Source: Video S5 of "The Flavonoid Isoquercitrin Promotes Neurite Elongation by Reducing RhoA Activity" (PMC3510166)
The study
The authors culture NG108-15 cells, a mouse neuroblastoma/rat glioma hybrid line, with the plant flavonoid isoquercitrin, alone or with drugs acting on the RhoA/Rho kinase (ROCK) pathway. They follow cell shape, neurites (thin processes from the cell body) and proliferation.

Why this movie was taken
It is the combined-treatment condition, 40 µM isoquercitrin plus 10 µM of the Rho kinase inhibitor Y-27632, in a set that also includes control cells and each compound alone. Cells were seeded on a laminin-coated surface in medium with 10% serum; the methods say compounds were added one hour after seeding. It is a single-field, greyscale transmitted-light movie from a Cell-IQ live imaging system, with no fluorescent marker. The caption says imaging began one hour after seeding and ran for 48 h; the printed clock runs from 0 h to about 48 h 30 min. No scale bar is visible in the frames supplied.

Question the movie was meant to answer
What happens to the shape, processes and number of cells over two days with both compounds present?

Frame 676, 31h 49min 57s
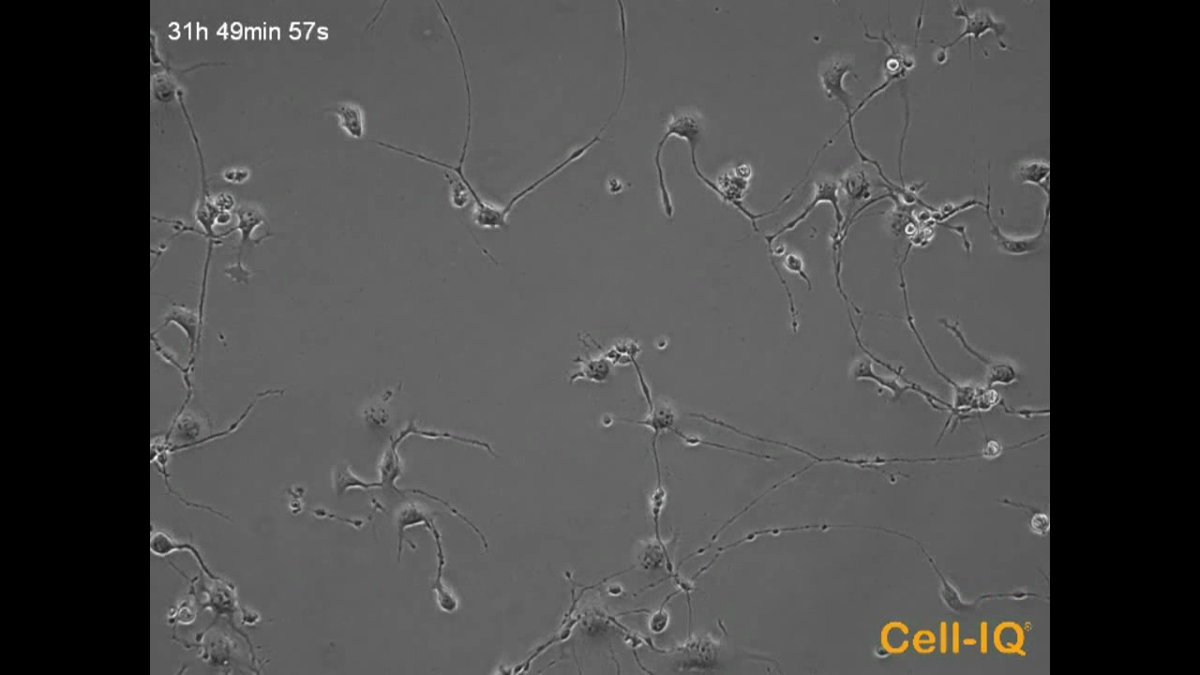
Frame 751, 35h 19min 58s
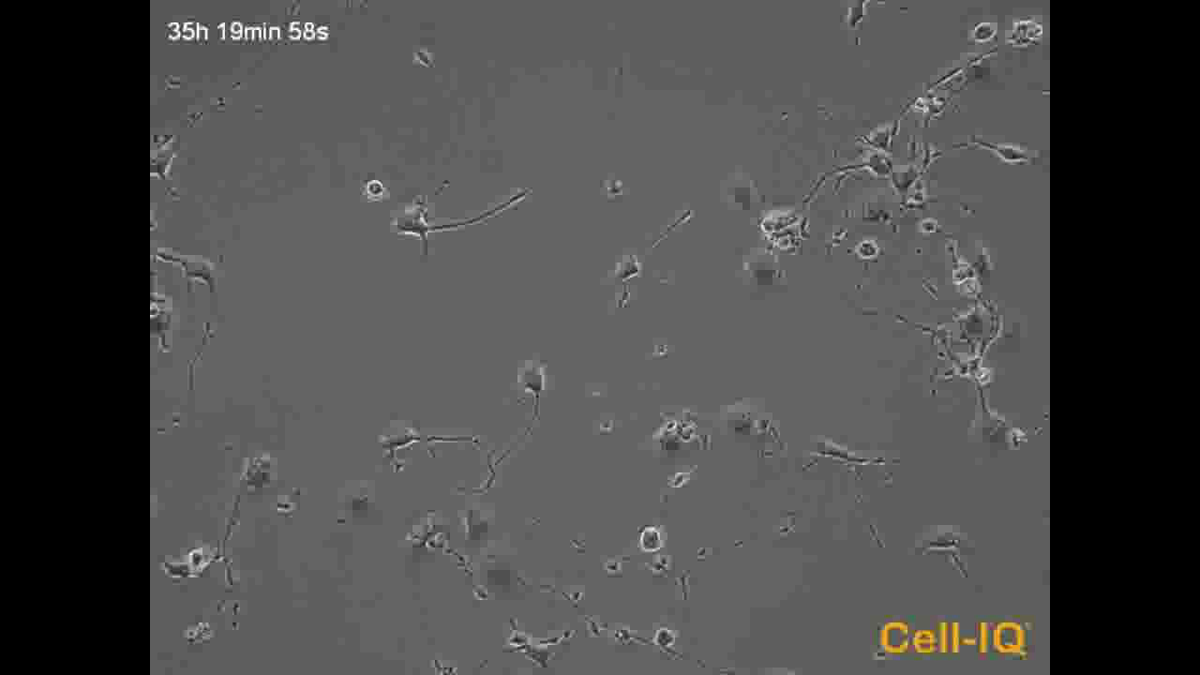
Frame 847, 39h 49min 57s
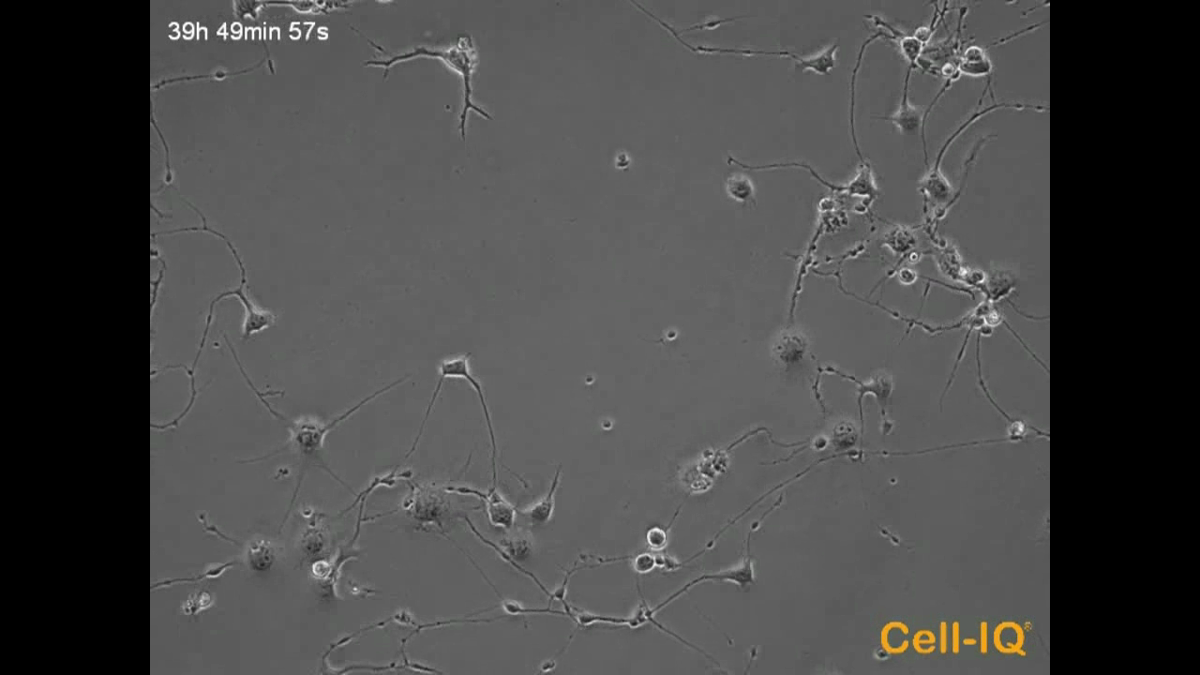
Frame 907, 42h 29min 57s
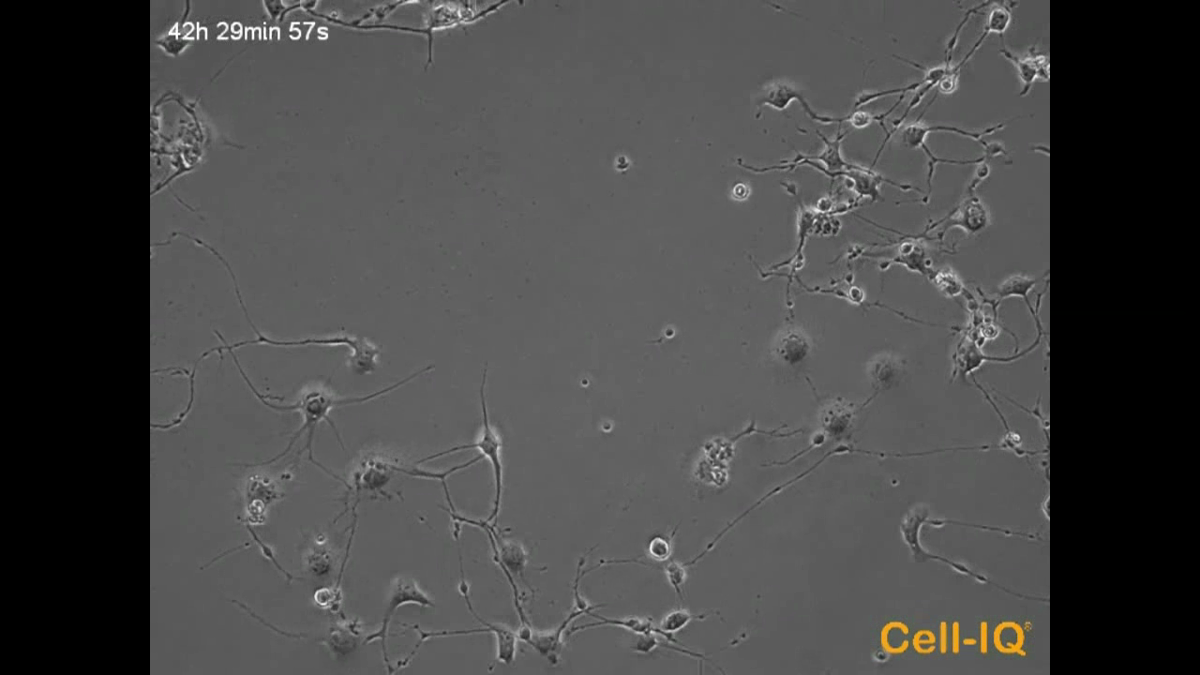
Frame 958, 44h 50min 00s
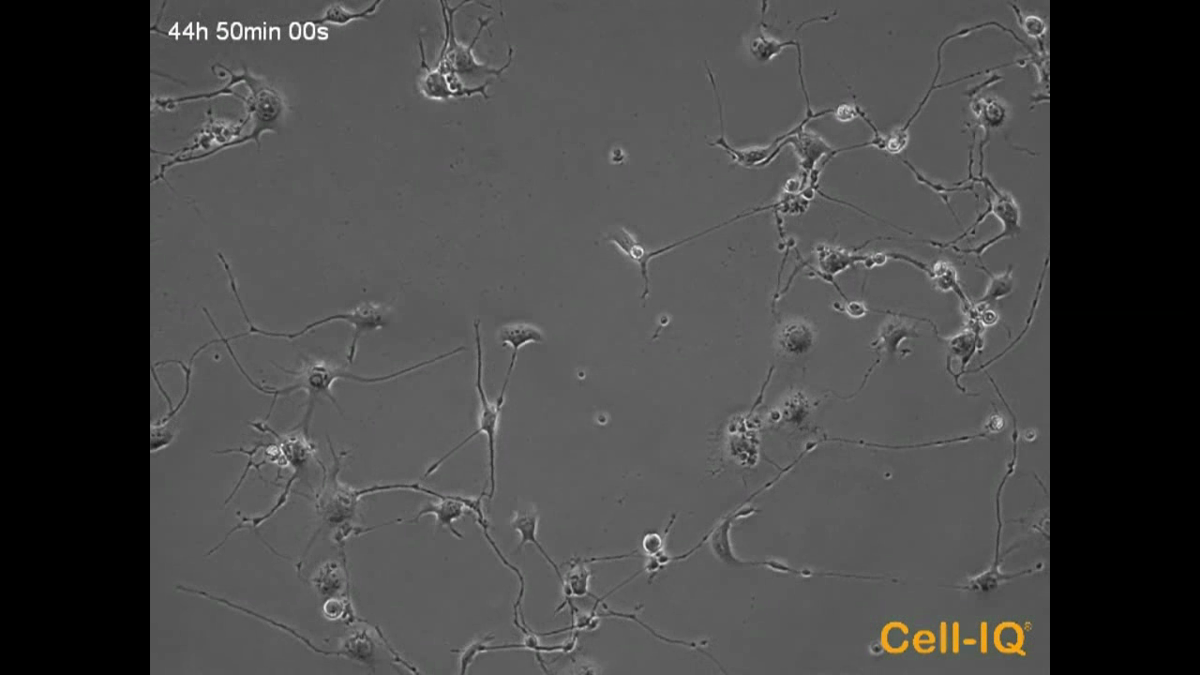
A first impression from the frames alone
A 'dead' lobed body comes to look like a flat, fringed, vesicle-filled living cell. Seen: around 31h50-34h40 the lobed cluster lies against a dark, flat, rounded cell. By about 37h30 the two form one body with bright vesicles over a flat base, and at 44h50-45h40 fine spikes ring its edge. At the left edge another large body packed with bright granules moves inward while spread. My notes called the lobed body dead cargo, which does not account for a spread, fringed base. Inference: a living cell may be collecting or engulfing a dying neighbour, or a cell may be filling with vacuoles (macropinocytosis or blocked lysosomal clearance). Chance overlap of a corpse and a flat cell is the dull alternative.

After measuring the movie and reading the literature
Debris clump and flat cells that meet
A knobbly clump that seems to become a spread, granule-filled cell is, followed frame by frame, a clump that separate flat cells come up against; of the two such bodies followed in this movie one came apart again and one did not, and whether any of the clump was swallowed cannot be seen.

Whether the clump is inside or on top of a cell needs z-stacks and dyes; transmitted light cannot show it, so engulfment is untested. What can be tested is where the parts come from and whether they come apart.

The appearance the first reader described is real in both bodies named. The main lobed body has a history: by 17-18 h a small cluster lies on a process strand, and at 20.7-21.5 h a passing cell contacts it, it joins another bead and is dragged along. At 28-30 h it is about 1100 px with 10-12 bright peaks. A flat cell already linked by a process sits against it from 31.7 h, and a phase-bright oval arrives along the strand at 36-37.3 h. Only then does it look like one vesicle-filled body.

From 37.3 to 43.0 h the composite stays at 1744-1993 px with 17-20 peaks, so no clearing is seen. A lobed part and a paler fringed oval can be told apart to about 42.6 h. A second flat cell abuts at about 45 h, and at 47-48.5 h an oval and a disc are visible with lobes on and between them. That the fringe belongs to the flat cell is inferred from position.

The left-edge body looks the same at 41-43 h, then comes apart: disc and lobes move from 21-27 to 88 px. So 1 of 2 bodies separates; the main one does not before the movie ends.

Some measurements go the other way. Area did not grow when the oval joined, and peaks rose from 11 to 17 before it did. Overlap or compaction would do this, but so would partial uptake. In the untreated movie, one motile granule-loaded cell with an attached lobe rounds, appears to divide, and leaves one clean and one granular cell; its granules look internal. One lobed granular body with cells also occurs in isoquercitrin alone. I found no clear case with Y-27632 alone, but my count failed its positive control. Hence the look is not limited to the double treatment, and no frequency or drug effect is claimed.

The text I read does not discuss this; stills show similar clusters without comment. ROCK inhibition speeds engulfment in L cells and macrophages, which keeps uptake plausible. I give external association about 65% and full or partial engulfment about 17%.

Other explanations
1. Full or partial engulfment by the flat cell (about 17%). For: long contact; no area gain when the oval joined and peaks rising from 11 to 17 before it did; ROCK inhibition speeds engulfment in macrophages and L cells. Against: no cup or closing boundary seen, no fading of lobes over about 6 h (stalled digestion would look the same), left-edge body comes apart. Not tested: inside versus on top.
2. One living lobed cell that re-spreads (about 10%). For: attached process and thin filaments at 28-30 h. Against: it gathers from beads on a strand and is towed, and the flat part traces to another cell.
3. Flat cell filling with its own vacuoles (about 8%). For: vesicular look at 44-45 h; granule-loaded living cell in S2. Against: lobes exist before the flat cell arrives. Not tested: no dextran or lysosome dye, and other flat cells in the field were not scored.
4. Compression artefact: unlikely; the sequence spans hundreds of frames and only isolated frames are blocky.

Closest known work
Nearest opened: PMC5380344 (opened in part): Y-27632 makes stabilin-2 L cells and macrophages ingest red cells or beads faster and 'overeat'. Same: drug, contact between cell and cargo. Differs: ingestion was scored there; here none is shown. What is left as new is only an unremarked instance of clump holding in NG108-15 cells, with no shown uptake and no shown drug effect.
PMC7090161 (opened in part): Y-27632 raises phagocytosis in trabecular meshwork cells; different cell, direct assay.
PMC8394172 (not opened, abstract opening): acute RhoA/ROCK inhibition restores phagocytosis in MerTK-lacking retinal pigment epithelium.
PMC4329815 (not opened, abstract opening): macropinocytic vacuoles and methuosis; relevant to the vacuole rival only.
Seven searches gave no NG108-15 paper on carrying or engulfing debris; a limited search.

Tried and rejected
An automatic lobe-density score to count such bodies in all four conditions failed its positive control: the known body scored 6-13 with frame maximum 13 (12 in one frame), so ordinary cells and crossings scored as high. No frequency per condition is claimed.
Areas whose masks swallowed a neighbour or process (for example frames 661, 677, 709, 1035) were set aside.
My first explanation of the rise in bright peaks (the arriving oval) is withdrawn: the rise to 17 came before the oval joined.
The top-scoring Y-27632 candidate, followed over frames 571-861, looked like a rounded cell, not a lobed composite.
One script stopped on a frame absent from the decoded set and was rerun.

